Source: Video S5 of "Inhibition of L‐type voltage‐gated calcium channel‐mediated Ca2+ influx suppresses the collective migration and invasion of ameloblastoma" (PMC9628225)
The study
The authors ask what L-type voltage-gated calcium channels, in particular Cav1.2 (encoded by CACNA1C), do in the movement and invasion of human ameloblastoma cells, using patient-derived primary cells and the AM-1 cell line.

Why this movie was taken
It tests CACNA1C knockdown in 3D culture. Spheroids of primary human ameloblastoma cells, transfected with scrambled (control) or CACNA1C siRNA, were embedded in collagen gel with Ca2+ in the medium. Green is a live-cell fluorescent dye that marks the cells; it is not a calcium reporter. Two panels run side by side, one per treatment. The caption names scrambled first, so left is probably scrambled and right siCACNA1C, but a faint "Scrambled" label in the last frame lies below and between the panels, so this is not certain. Printed clocks run from 0 to about 45 h 21 min. The methods give one image every 15 min for spheroid assays. No scale bar is visible in the frames seen.

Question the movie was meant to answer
Does CACNA1C knockdown change how spheroid cells behave in the surrounding collagen over about 45 h, and if so, how?

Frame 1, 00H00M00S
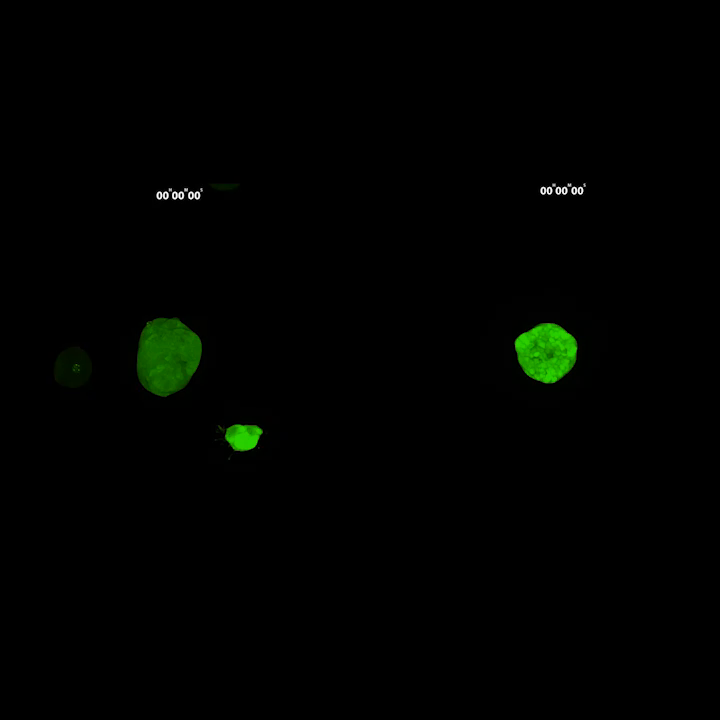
Ameloblastoma cells are odontogenic epithelial tumour cells, here packed into spheroids that resemble small tumour nests facing a stroma-like collagen gel. To invade, cells at the rim must extend actin-driven protrusions, grip collagen through integrins, pull with actomyosin, and squeeze between or digest the fibres, either singly or as strands still joined by cadherins. Calcium entry is known in other migrating cells to tune protrusion, contractility and adhesion turnover. Cav1.2 is the pore-forming subunit of an L-type channel best known from muscle and neurons, and knocking down CACNA1C tests whether these epithelial cells use it to invade.

At time zero the large spheroids in both panels are still cohesive: their edges are smooth and no cells have left, so cell–cell adhesion and cortical tension probably hold them compact. In the probable knockdown spheroid, individual cells form a tight cobblestone. The exception is a small aggregate in the probable control panel, which already bears a few thin processes or cells at its rim, so invasion there may have begun before filming. Dye brightness differs between aggregates, reflecting loading or depth rather than calcium. The panels also start with different spheroid numbers and sizes, so each spheroid is best compared with its own starting state.

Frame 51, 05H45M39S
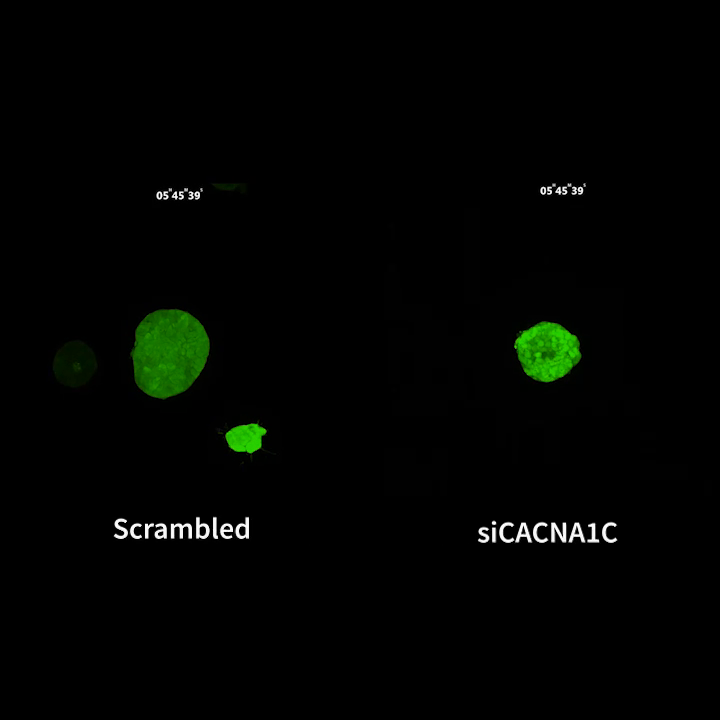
The on-screen labels now settle the assignment: scrambled control is left, siCACNA1C right. Over nearly six hours the large control spheroid loosens and expands, its projected area growing by roughly a third while its edge stays closed and its cell outlines become clearer. That is too fast for division alone, so its cells are probably relaxing cortical tension, swelling or flattening against the collagen; a focus shift could contribute.

The small control aggregate is the most active. Its rim cells keep thin processes in the gel and send out new ones in other directions, while its body becomes lobed. A thick extension seen near 4 h 45 min is gone an hour later, consistent with a cell or strand probing and retracting rather than escaping.

The CACNA1C-knockdown spheroid barely enlarges. Its surface cells look rounder and bulge slightly, with tiny projections at one side, so its cells are not inert. Neither large spheroid has invaded yet, so a knockdown effect on invasion cannot be judged.

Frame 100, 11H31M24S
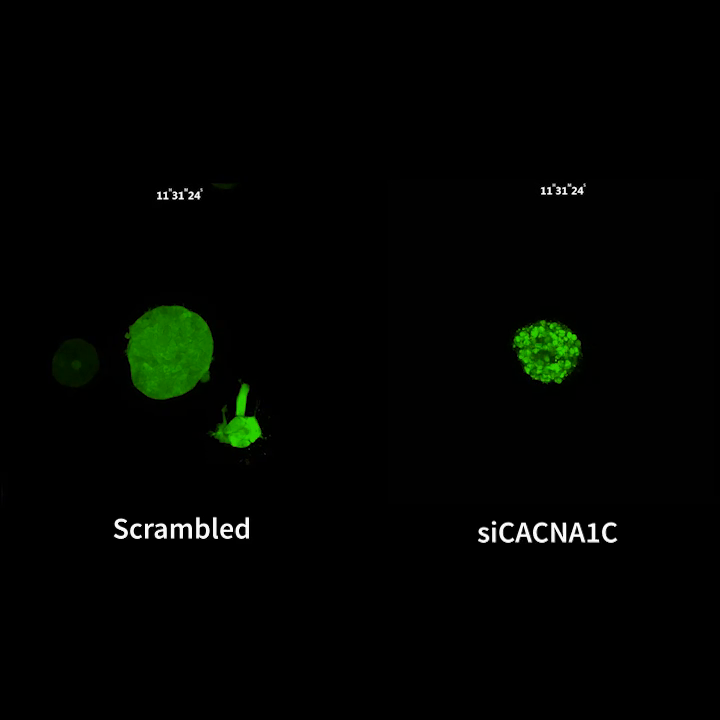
The small control aggregate has moved from brief probing to large, restless protrusion. From about 8 h it pushes two broad, ragged-tipped extensions into the collagen. One reshapes repeatedly, thins into a strand that sweeps around the body, and is a short fan by 11.5 h. The other swings round, thickens and lengthens to roughly the body's own diameter. It stays joined to the body, which suggests an elongated leader cell or short cohesive strand, probably pulling on fibres by actomyosin through integrin adhesions; none has yet left. The large control spheroid expands more slowly, by about a fifth, and from about 9.5 h grows small buds at its rim, probably its first cells entering the gel.

The CACNA1C-knockdown spheroid grows only about 6% and sends out no strands. Between about 7 and 11 h its cells become rounder and more separate, with dark gaps between them, so cell–cell contacts are probably loosening without producing invasion. Over the same hours its summed dye signal falls by about a sixth and fine specks gather at its rim, as leakage or blebbing from stressed cells might produce. Poor adhesion or spreading could also explain the rounding, so lost viability is a rival to a specific motility defect.

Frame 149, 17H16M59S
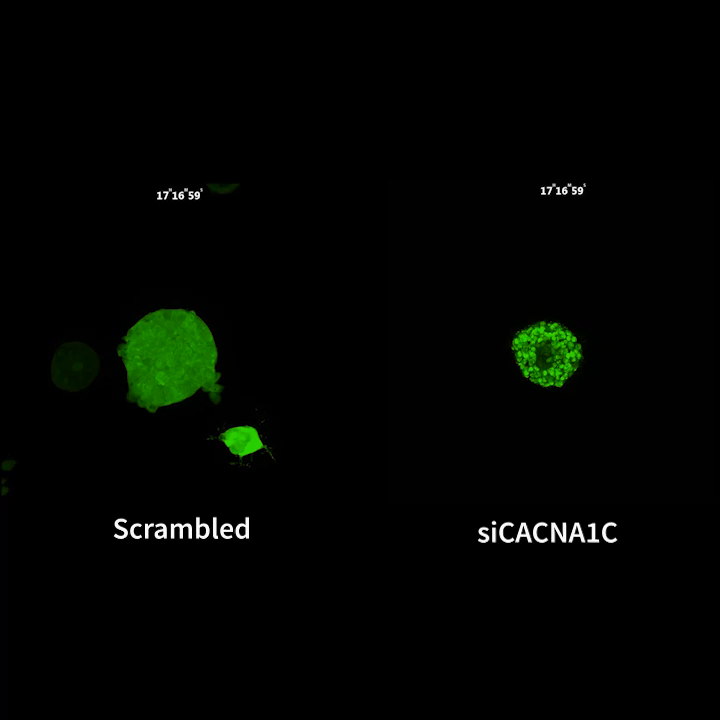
The large control spheroid is now starting to invade from several parts of its rim. The bud facing the small aggregate grows into a cluster of rounded cells by 17 h, and new lobes form on the opposite side and lower rim, mostly after 15 h. The cells stay attached to the spheroid, so this looks like collective budding, probably as rim cells loosen cortical tension and pull on or digest collagen. Division could add cells.

The small control aggregate does not convert its extensions into lasting invasion. The thick one shortens, thins and is gone by about 16 h, while another strand sweeps round the body until about 13 h and a further one comes and goes near 14 h. Protrusion is therefore vigorous but probably lacks stable anchorage. Its angular body and fine processes suggest it still pulls on the gel.

The CACNA1C-knockdown spheroid sends out no buds. Its outline swells by a further 9% or so, mostly by 14 h, and then stops, as its separate, rounded cells come to ring a larger dim centre from about 13 h. This could mean core cell death, dye loss or poor imaging depth. The ring's dye holds steady from here, which argues against steady bleaching, but lost viability remains a rival explanation.

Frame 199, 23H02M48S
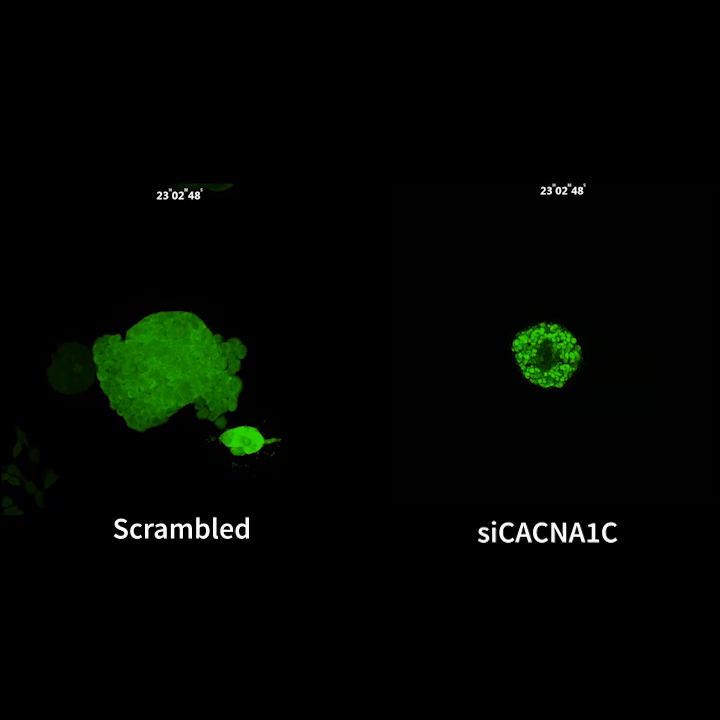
The large control spheroid has gone from budding to a broad collective advance. Its projected area grows by about two-thirds in under six hours, too fast for division alone, so cells are probably moving or being pushed out of the mass. Separate buds on the side facing the dim spheroid lengthen until about 21 h, then merge into one front by 22 h. The opposite flank bulges from about 18–19 h into lobes of rounded, still-attached cells. The upper cap and part of the lower rim stay smooth, so escape is local, perhaps where cortical tension or collagen resistance is weakest.

The small control aggregate still extends and withdraws processes, including a thick bud near 20 h. Dim, separate, often elongated control cells move in from beyond the field's corner, suggesting that some migrate singly. The dim neighbouring spheroid, which has enlarged slowly since the start, roughens on its far side from about 21–22 h, so it is probably beginning to bud too.

The CACNA1C-knockdown cells barely change position, and the dim centre persists. Control cells at the advancing lobes are rounded too, so roundness alone does not indicate death, but this near-immobility still fits either a motility defect or lost viability.

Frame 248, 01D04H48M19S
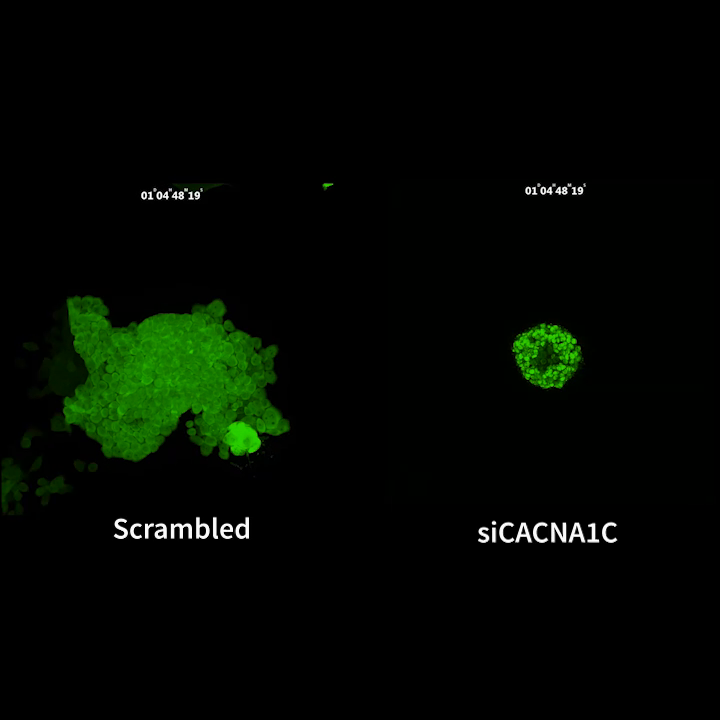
The large control spheroid is now dispersing outward as a loosened but mostly attached mass, its projected area nearly doubling in under six hours. On the side facing the dim spheroid, the single front splits from about 26 h into two arms that pass above and below it, leaving a concave edge. The neighbour probably acts as an obstacle that deflects cells into the more yielding collagen. It is not inert: from about 24 h the dim spheroid sheds single cells and sends out processes on its far side, so a second control spheroid is invading. The smooth cap is breached at its shoulder by a bud from about 24 h. Along the opposite flank, rounded rim cells separate, probably as cadherin contacts weaken, and a few look detached by 28.8 h. Rounded shapes there fit bleb-based or pressure-driven movement, though blebs are not resolved, while the dimmer cells around the neighbour are often elongated, as in adhesive crawling.

The small aggregate loses its long process and becomes compact and lobed as these cells reach and surround it.

The CACNA1C-knockdown cells hold almost the same positions, and many look smaller than the control's rounded rim cells, as shrinking or fragmenting cells would if both panels share a scale. Their retained dye argues against wholesale membrane rupture but does not prove viability.

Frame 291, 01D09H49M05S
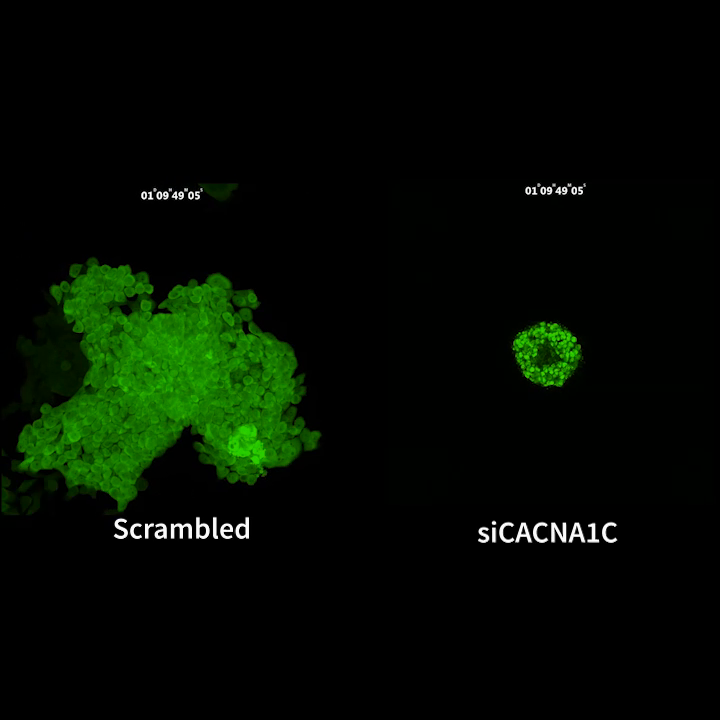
The control cells keep spreading as a connected mass, which adds about 70% to its projected area in five hours. The two arms passing the dim spheroid lengthen throughout, and the upper one widens after about 31 h into a loose head of rounded cells. At the shoulder, a single bud becomes a cluster by 31 h and spreads over the once-smooth cap by 33 h, so that edge was slow to yield rather than a lasting barrier. Some cells here become tapered and bridge gaps, probably pulling on collagen or neighbours, so rounded and elongated movement coexist in the same mass. The dim spheroid also keeps spreading: its outline turns ragged with emerging cells and its area roughly doubles, so invasion is not peculiar to one control spheroid.

The small aggregate, now surrounded, sheds bright specks from about 32.5 h and a lump begins to bulge from its side, while most of its cells stay together as one body. The small fragments suggest that some of its cells are dying.

The CACNA1C-knockdown spheroid keeps its size and dim centre, and still sheds no cells. Five more hours of stasis strengthen the contrast without separating blocked motility from lost viability.

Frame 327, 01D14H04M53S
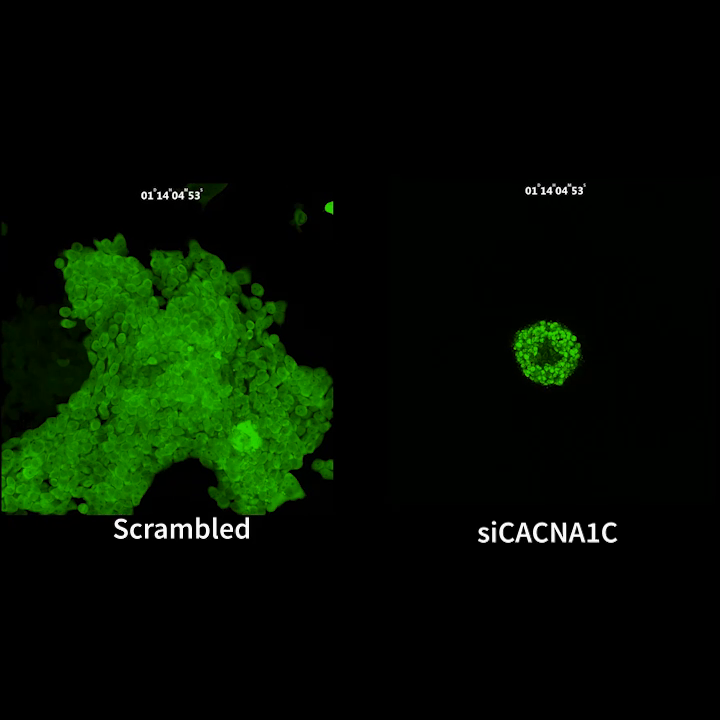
The control cells have moved from spreading as one mass to also releasing small groups. On the flank away from the dim spheroid, rim cells taper and point outward by 34.5 h, then become part of a wider lobe. A few cells below it stretch away from about 35 h and form a separate cluster by 37 h, probably once traction outward exceeds their cadherin contacts. Nearby, one broad, smooth-edged cell becomes angular, as expected of a spread, collagen-gripping leader. Cells also fill the cleft between the lower arms, leaving a smooth arch that may be held under tension. Control cells are dividing as well: one near the shoulder rounds up and splits into two small daughters at about 37 h, so growth adds to the spread. The mass now leaves the field, so area understates its advance.

The lump beside the small aggregate separates by about 34 h and then fades among its neighbours by about 36 h, but most of the aggregate's bright material persists as one body among the control cells. Death of some cells, perhaps with uptake of their debris by neighbours, remains possible.

The CACNA1C-knockdown spheroid is unchanged, so viability is still untested.

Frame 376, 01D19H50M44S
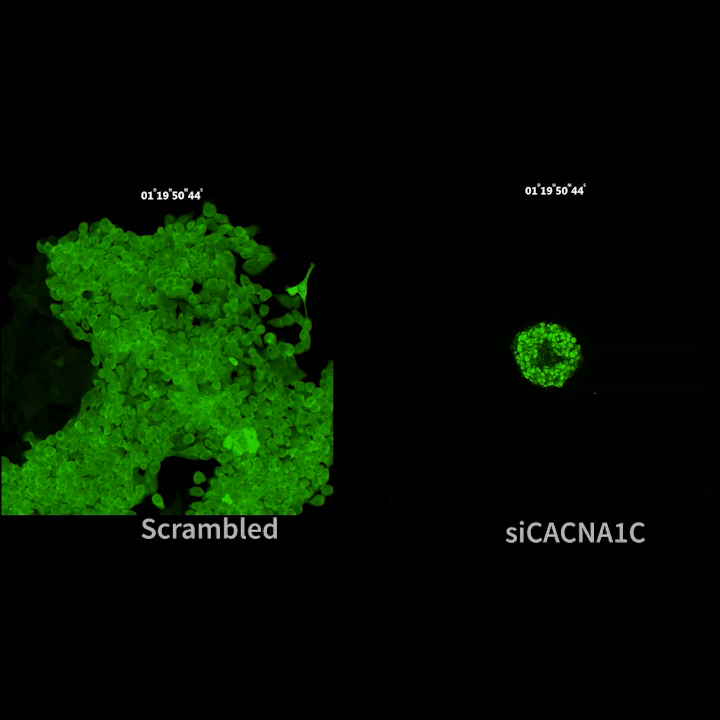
The control mass is thinning as it spreads: its bright, probably multilayered centre becomes more even, cells resolve more clearly, and small gaps open between them by 43.8 h. Cells probably leave the core faster than division refills it, although division continues: a single rounded cell in the outer chain splits in two at about 41.8 h. The front opposite the arch fills its cleft by about 39 h and keeps advancing. The group that had separated is overtaken by the mass by about 40 h, so that release was temporary.

On the outer flank, cells line up in a loose chain and loop from about 40 h, perhaps following a path in the collagen opened by others. Bright single cells also enter from beyond the field. One compact, lobed cell covers about five cell widths in half an hour, far faster than the front, which looks more amoeboid than mesenchymal. Another becomes a spindle with long, thin processes reaching the chain, as in mesenchymal crawling. These could be stromal or immune cells carried over in primary culture, since no marker identifies them.

The CACNA1C-knockdown spheroid remains static with a dim centre, its viability still untested.

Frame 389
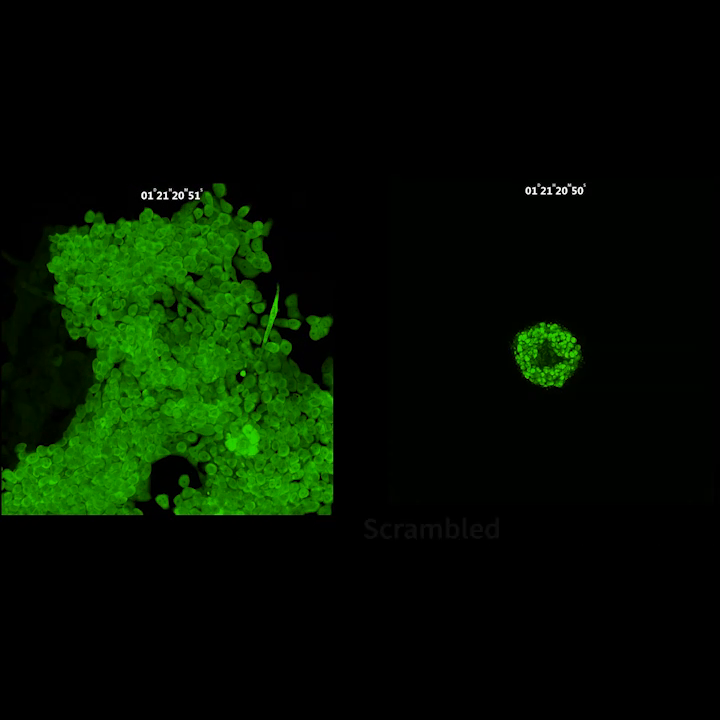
The control cells are still loosening at their margin as the movie ends. The curved chain on the outer flank breaks between about 44.1 and 44.6 h, leaving a small cluster that drifts outward, probably as traction exceeds its contacts; the earlier group was reabsorbed, so this separation may not last. Over the same half hour the bright crawling cell, apparently the same one, withdraws its process from the chain and becomes a spindle against the mass, then shortens and re-extends a process. Inside the mass, stretched cells bridge gaps that open and partly refill, so neighbours are still pulling on and replacing one another, while cells beneath the arch close in on the hole. One bright cell fragments by about 44.3 h and leaves a small sphere in a dark space, suggesting apoptosis amid the spread.

The old small aggregate now resolves into rounded lobes and is still one body, so its earlier shedding did not destroy it.

The CACNA1C-knockdown spheroid has shed no visible cells in 45 h. CACNA1C loss therefore appears to block outgrowth here, but without a viability readout or replicates, the movie cannot establish a specific motility defect.

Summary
Ameloblastoma cells leave a spheroid when rim cells loosen their contacts, push or pull into collagen and draw neighbours along. The large control spheroid did this in stages. It was compact and smooth at 0 h, then rounded up and enlarged by about two-thirds with a nearly closed edge by 11.5 h, with small rim buds from about 9.5 h. The buds became a broad collective front by 22–23 h. By 28.8 h two arms were passing a dim neighbouring spheroid, and by 38 h the mass had run out of the field, having covered about fifteen times its starting area. From then it thinned, opened gaps and shed small clusters, some only temporarily, alongside bright single cells. Most advancing cells stayed attached and many were rounded, so outward traction and crowding pressure may both contribute; divisions at about 37 and 41.8 h show that growth does too. The dim control spheroid also enlarged, then shed its own cells from about 24 h. The small control aggregate repeatedly extended and withdrew processes before being surrounded. The CACNA1C-knockdown cells changed from a tight cobblestone to separate round cells by 11.5 h, then formed a dim-centred ring that barely moved through 45 h.

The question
The movie answers partly. CACNA1C knockdown goes with a near-complete absence of outgrowth: two control spheroids spread widely and a third protruded vigorously, while the knockdown spheroid grew by less than a fifth, mostly before 14 h, and shed no visible cells. The contrast is far larger than the modest difference in starting size between the two large spheroids. It fits a role for Cav1.2 in invasion, but not uniquely. The rounding, dye loss and rim specks at 7–11 h and the dim centre could also mean stress, death or failed spreading, and the dye reports neither viability nor calcium. Companion movies help a little: primary knockdown cells on a flat surface stay mostly round and fail to spread, yet keep changing place for 48 h, so knockdown is not immediately lethal there; and AM-1 spheroids given the channel blocker verapamil also turn into separate round cells without leaving. Slower growth is another rival, since other work found that Cav1.2 promotes ameloblastoma cell proliferation through NFATc1 (PMC9440535). With one knockdown spheroid and no rescue, the movie cannot isolate a motility defect.

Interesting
1. Knockdown cells separate yet do not leave. Lost cohesion may not be enough for invasion without traction, or the cells may be dying. In other cancer cells L-type channels, though not CACNA1C in the line tested, stabilise filopodia so that they mature into adhesions (PMC5146291), so missing anchorage is one candidate. The rounding is clear; its cause is not. Cadherin staining, a death dye, caspase imaging and siRNA-resistant CACNA1C rescue would test this.

2. Control cells enlarge the spheroid for hours before breaching its rim locally. Swelling, tension release or flattening could prime escape. I am moderately sure of the sequence, because the dim control spheroid also enlarges before it sheds cells, although focus may contribute. Z-stacks, myosin inhibition and collagen bead tracking would separate these.

3. Neighbours seem to shape the advance: the front splits around the dim spheroid even though that spheroid is itself invading, and the small, bright aggregate never spreads lastingly. The dim spheroid may be an obstacle or its cells may repel or pull on the front. The deflection is clear but its cause uncertain. The fast and spindle-shaped bright cells may be stromal; fibroblasts promote collective ameloblastoma invasion in 3D co-culture (PMC5715246). Size-matched spheroids at set spacings, with epithelial and stromal markers, would test both.

